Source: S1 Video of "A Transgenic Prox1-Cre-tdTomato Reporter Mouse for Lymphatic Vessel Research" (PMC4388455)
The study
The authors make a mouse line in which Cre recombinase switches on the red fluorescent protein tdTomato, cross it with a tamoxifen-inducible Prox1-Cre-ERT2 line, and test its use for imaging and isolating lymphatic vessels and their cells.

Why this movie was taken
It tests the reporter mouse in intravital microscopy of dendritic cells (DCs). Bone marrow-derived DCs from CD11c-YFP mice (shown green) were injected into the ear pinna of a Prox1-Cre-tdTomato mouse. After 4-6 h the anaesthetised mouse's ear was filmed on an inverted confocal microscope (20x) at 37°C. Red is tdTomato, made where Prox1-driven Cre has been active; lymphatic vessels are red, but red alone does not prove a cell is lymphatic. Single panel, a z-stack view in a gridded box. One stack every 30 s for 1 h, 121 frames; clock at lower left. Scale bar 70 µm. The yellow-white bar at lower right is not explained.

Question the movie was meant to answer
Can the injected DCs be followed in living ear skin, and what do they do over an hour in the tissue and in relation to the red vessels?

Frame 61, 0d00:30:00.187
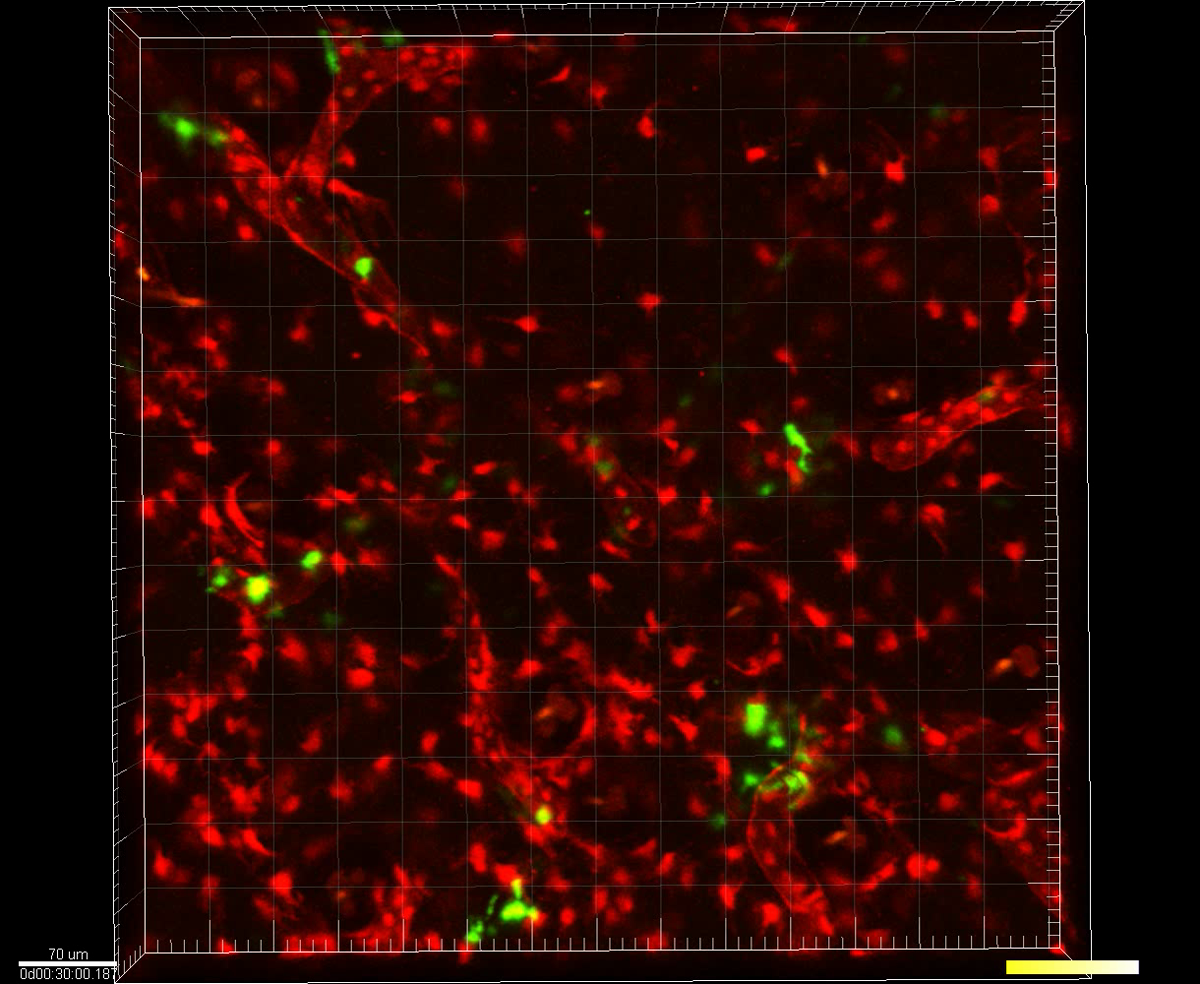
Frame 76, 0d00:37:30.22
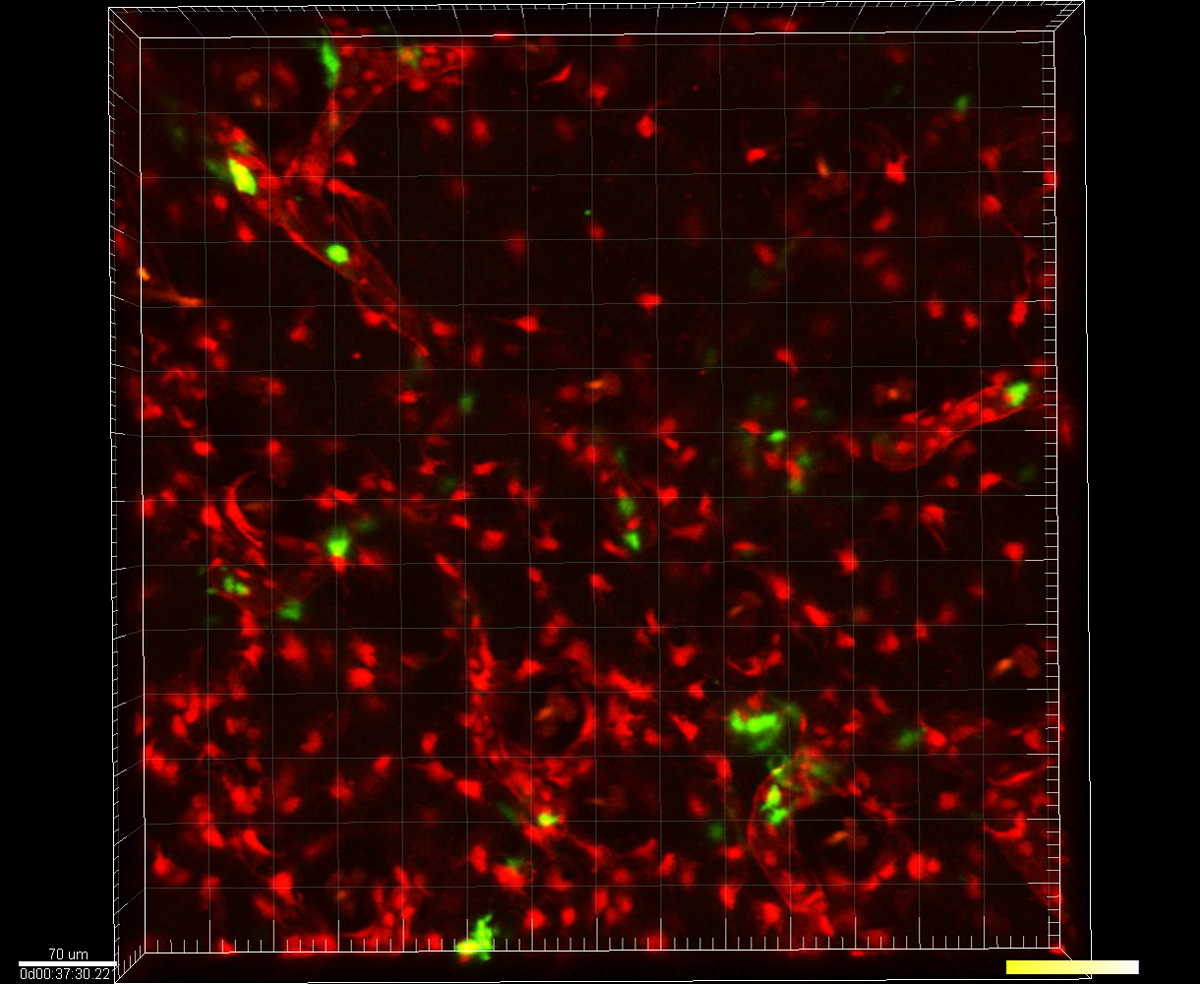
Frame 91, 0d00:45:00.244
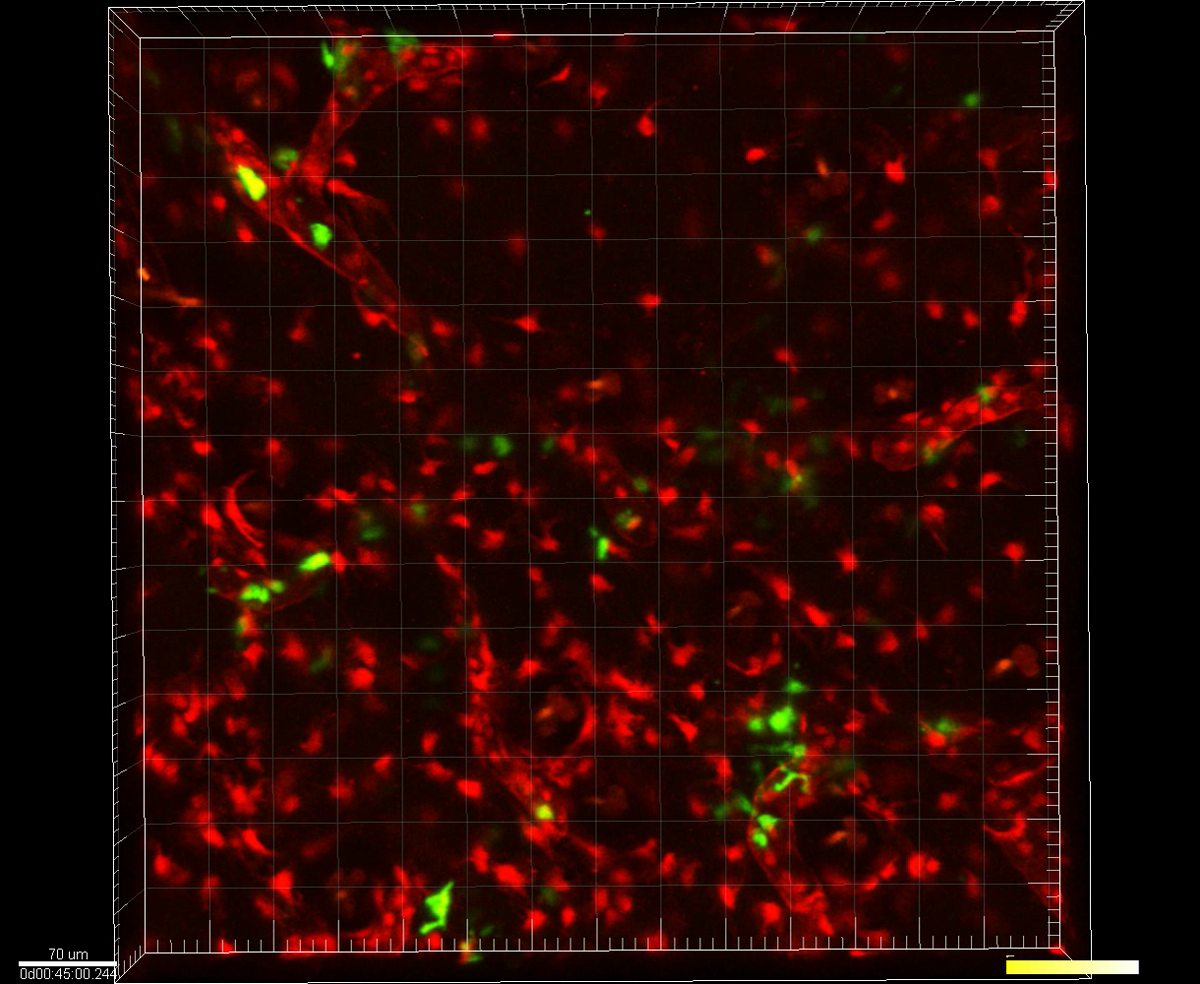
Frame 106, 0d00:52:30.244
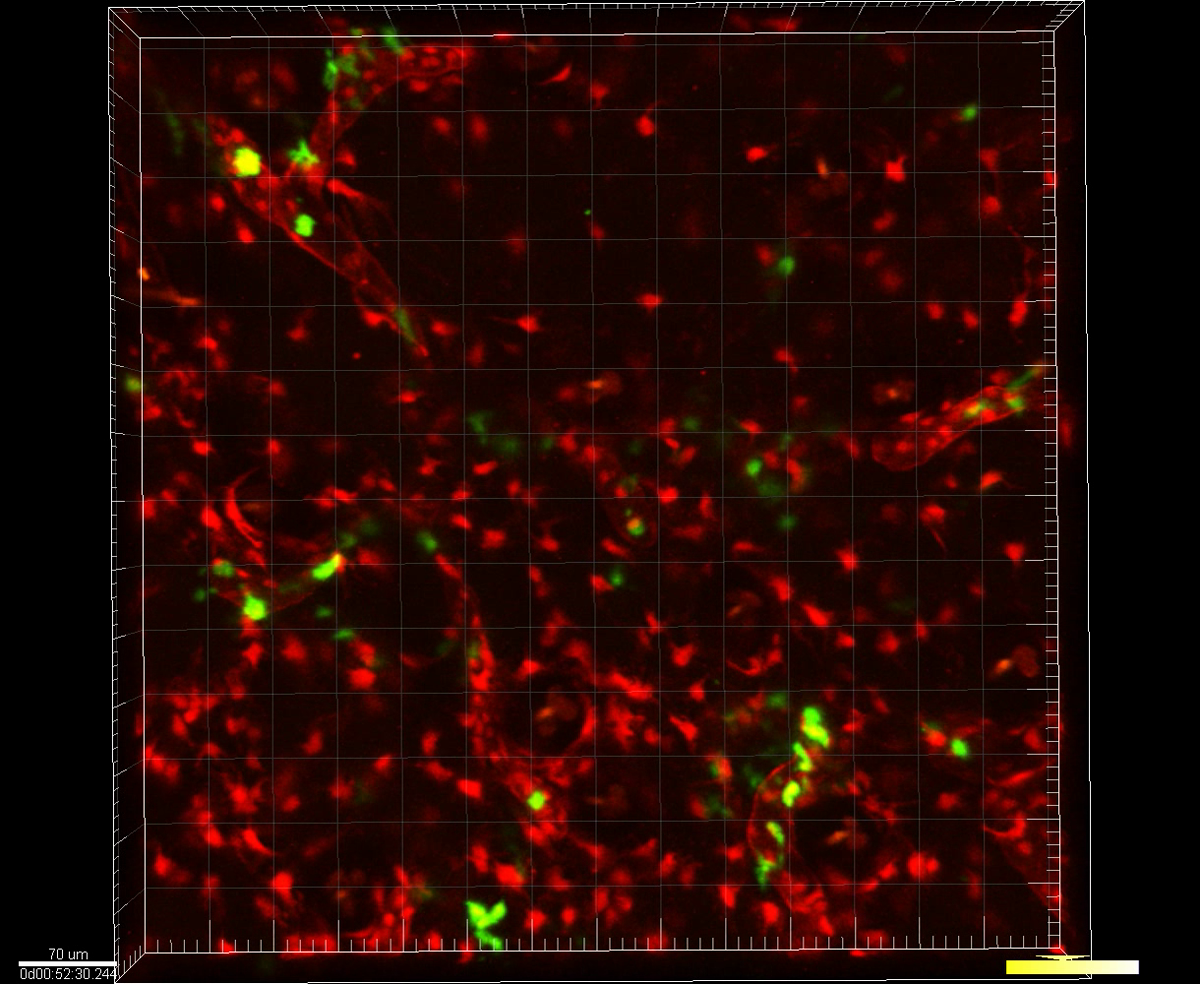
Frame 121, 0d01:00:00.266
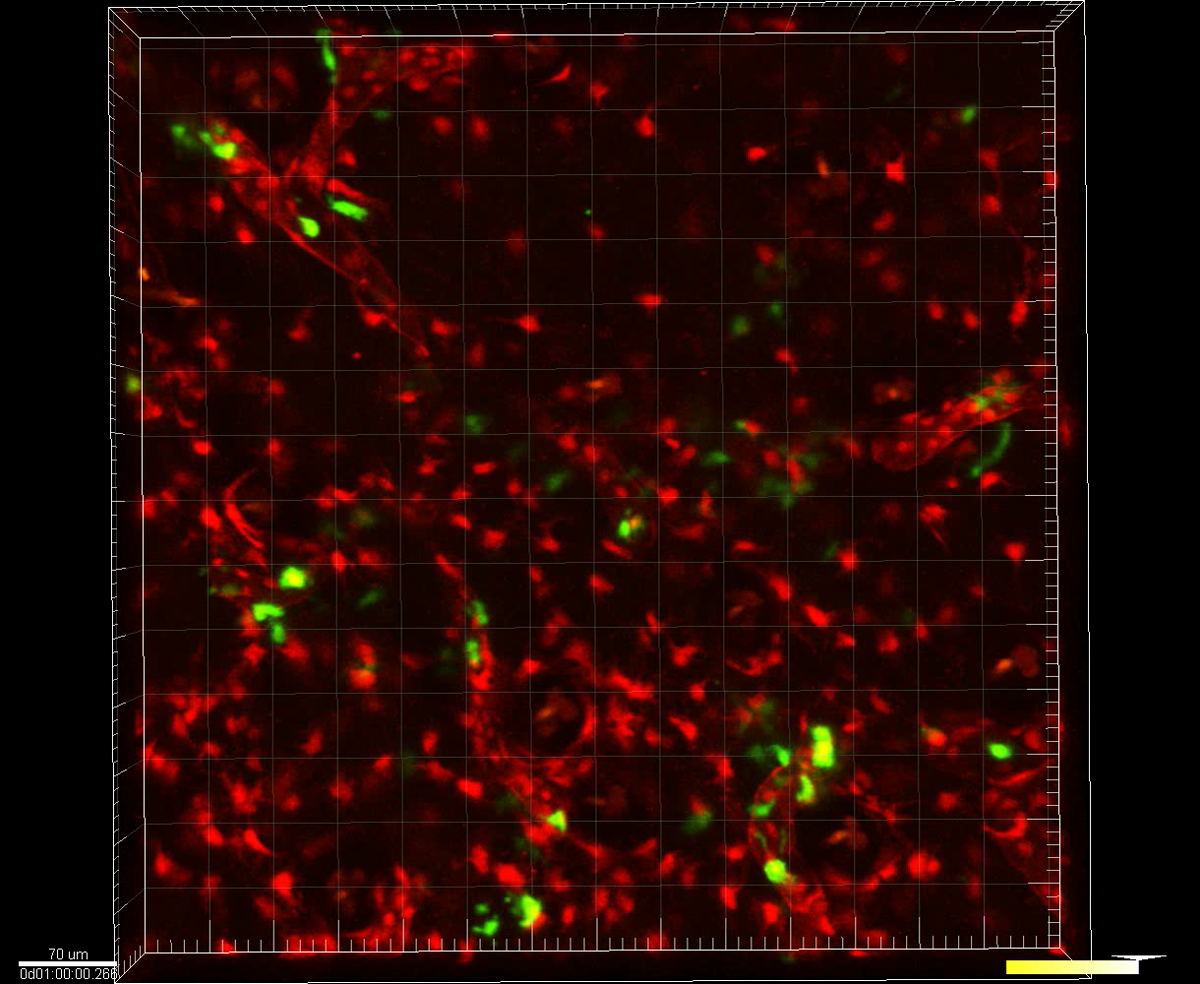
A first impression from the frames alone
DCs gather at one end of the curved vessel, form branched strands, then a file along the wall. DCs first hover in tissue at the upper end. They then appear as thin strands over the wall (about frames 90-97), and by frames 103-107 as compact bodies lined up along one limb, one of which later moves down the limb. Other vessels in the same field do not collect as many cells. The concentration may reflect a CCL21-rich patch or a gap used by successive cells. DC-to-DC recruitment, or simply nearness to the injected cells, could also explain it.

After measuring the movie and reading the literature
Dendritic cells gather over one lymphatic vessel end
In one movie of living mouse ear skin, injected immune cells gather over the upper end of one curved lymphatic vessel and a few then move down along it, which fits known vessel entry and crawling, but the flattened view cannot show that they are inside or share a doorway.

Dendritic cells (DCs) leave skin by entering blind-ended lymphatics and crawling along them. The first reader saw DCs collect at one end of a curved vessel beside a hair follicle, form strands, then line up along it, and suggested a special patch or gap.

What could not be tested comes first. The movie is a projection: red is not hidden by green and yellow follows brightness, so no cell can be placed inside or outside in depth. No chemokine, basement membrane or junction was stained. The only side view, S2, is a crop of the same recording at another vessel, so this is one vessel in one movie.

What is seen: green over this vessel grows 3.6-fold, the field 1.6-fold, and spreads down the limb. One branched cell straddles the wall line and thins to a strand. Of 14 tracks ever over the vessel, 3 end far down the limb; one travels 88 um net in 10.5 min and stays between the walls from frame 99. Drift and saturation are negligible. Against the first reader, DCs were at this end from frame 1, the limb began to fill at frames 61-75, and per vessel area the left curved vessel is equally full (24% against 22%).

Why here? Random walks from frame 1 give 1.0 cell against 4.5 observed, but other vessels also exceed chance; from frame 76, scaled for cell supply, p is 0.07. Cells are biased towards, or held at, vessels in general. A pool of DCs beside this end is a plausible reason for its large share, yet early nearby green does not significantly predict the final amount across vessels when green already over them is left out (rho 0.57, p=0.18).

A shared doorway is not shown. All 3 inward crossings are at the upper end, but spread over about 30 um; 5 of 8 crossings go outward, 4 at a poorly defined part of the inner side. This supports cells passing over or under the vessel, at least for some.

The paper reports DC movement and one entry, with tracks at a different vessel. DC entry, patrolling and arrest in ear capillaries, and preferred crossing sites guided by CCL21, are published. What remains is one more instance of a known behaviour.

One cell at frames 18-26 seems to move from over the vessel into tissue. DC exit was reported never seen. Passing over is more likely; the raw stack would decide.

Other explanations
1. One fixed doorway (basement-membrane gap or chemokine hot spot) used by successive cells, about 12%. For: 3 of 3 inward crossings are at the upper end and green overlaps the outer-wall line 20-50 um along it in several episodes. Against: n is 3; the points spread over about 30 um, wider than a cell; green also bridges the wall lower down, about 60 um along at frames 94-105 and 80-90 um at 83-92; the bright cell came along the faint upper extension of the vessel and may already have been inside.
2. Most cells pass above or below the vessel, about 27%. For: 5 of 8 crossings are outward, and an early cell lay 3-4 um beyond the inner side at frames 12-13, then went back over the vessel and out. Against: late lower-limb green stays largely between the walls.
3. DC-to-DC recruitment: under 5%; no test here separates it from rivals 1 and 2.
4. Display, drift or bleaching artefact: under 2%; drift is negligible and green grows here more than in the field.

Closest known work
Nearest: PMC6440485 (opened, passages): YFP DCs in red lymphatic capillaries of mouse ear filmed for 60 min; they enter, patrol and arrest. Same preparation and behaviour. It states DC exit from a capillary was never seen.
PMC11294460 (opened, passages): DCs cross lymphatic endothelium preferentially at multicellular junctions, guided by CCR7/CCL21, in culture and skin explants. Same idea of preferred sites; junctions and CCL21 not imaged here.
PMC6426755 (opened, passages): review; CCL21 deposits mark basement-membrane gaps at entry, and openings in cultured endothelium serve successive waves of neutrophils.
PMC8161367 (opened, passages): review; approach, entry through flaps, slow crawling; interstitial speed 4-5 um/min against a mean 5.4 um/min here.
Pflicke and Sixt 2009 (portals) was seen only as cited; not opened.
Left as new: only this one instance of DCs gathering over one vessel end, not found described in the passages read.

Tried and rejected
Depth from occlusion: red is not reduced under green (median excess positive in all four regions), so no depth order can be read; yellow follows green brightness everywhere, also far from vessels, so it does not mean inside. Nearness as a cross-vessel predictor: not significant once green already over the vessel is removed. One automatic track ("bright cell") locked on to the upper cluster and was redone backwards from frame 121. Green in/out window sums in a check mix several cells and were not used. S2 as an independent repeat was rejected.

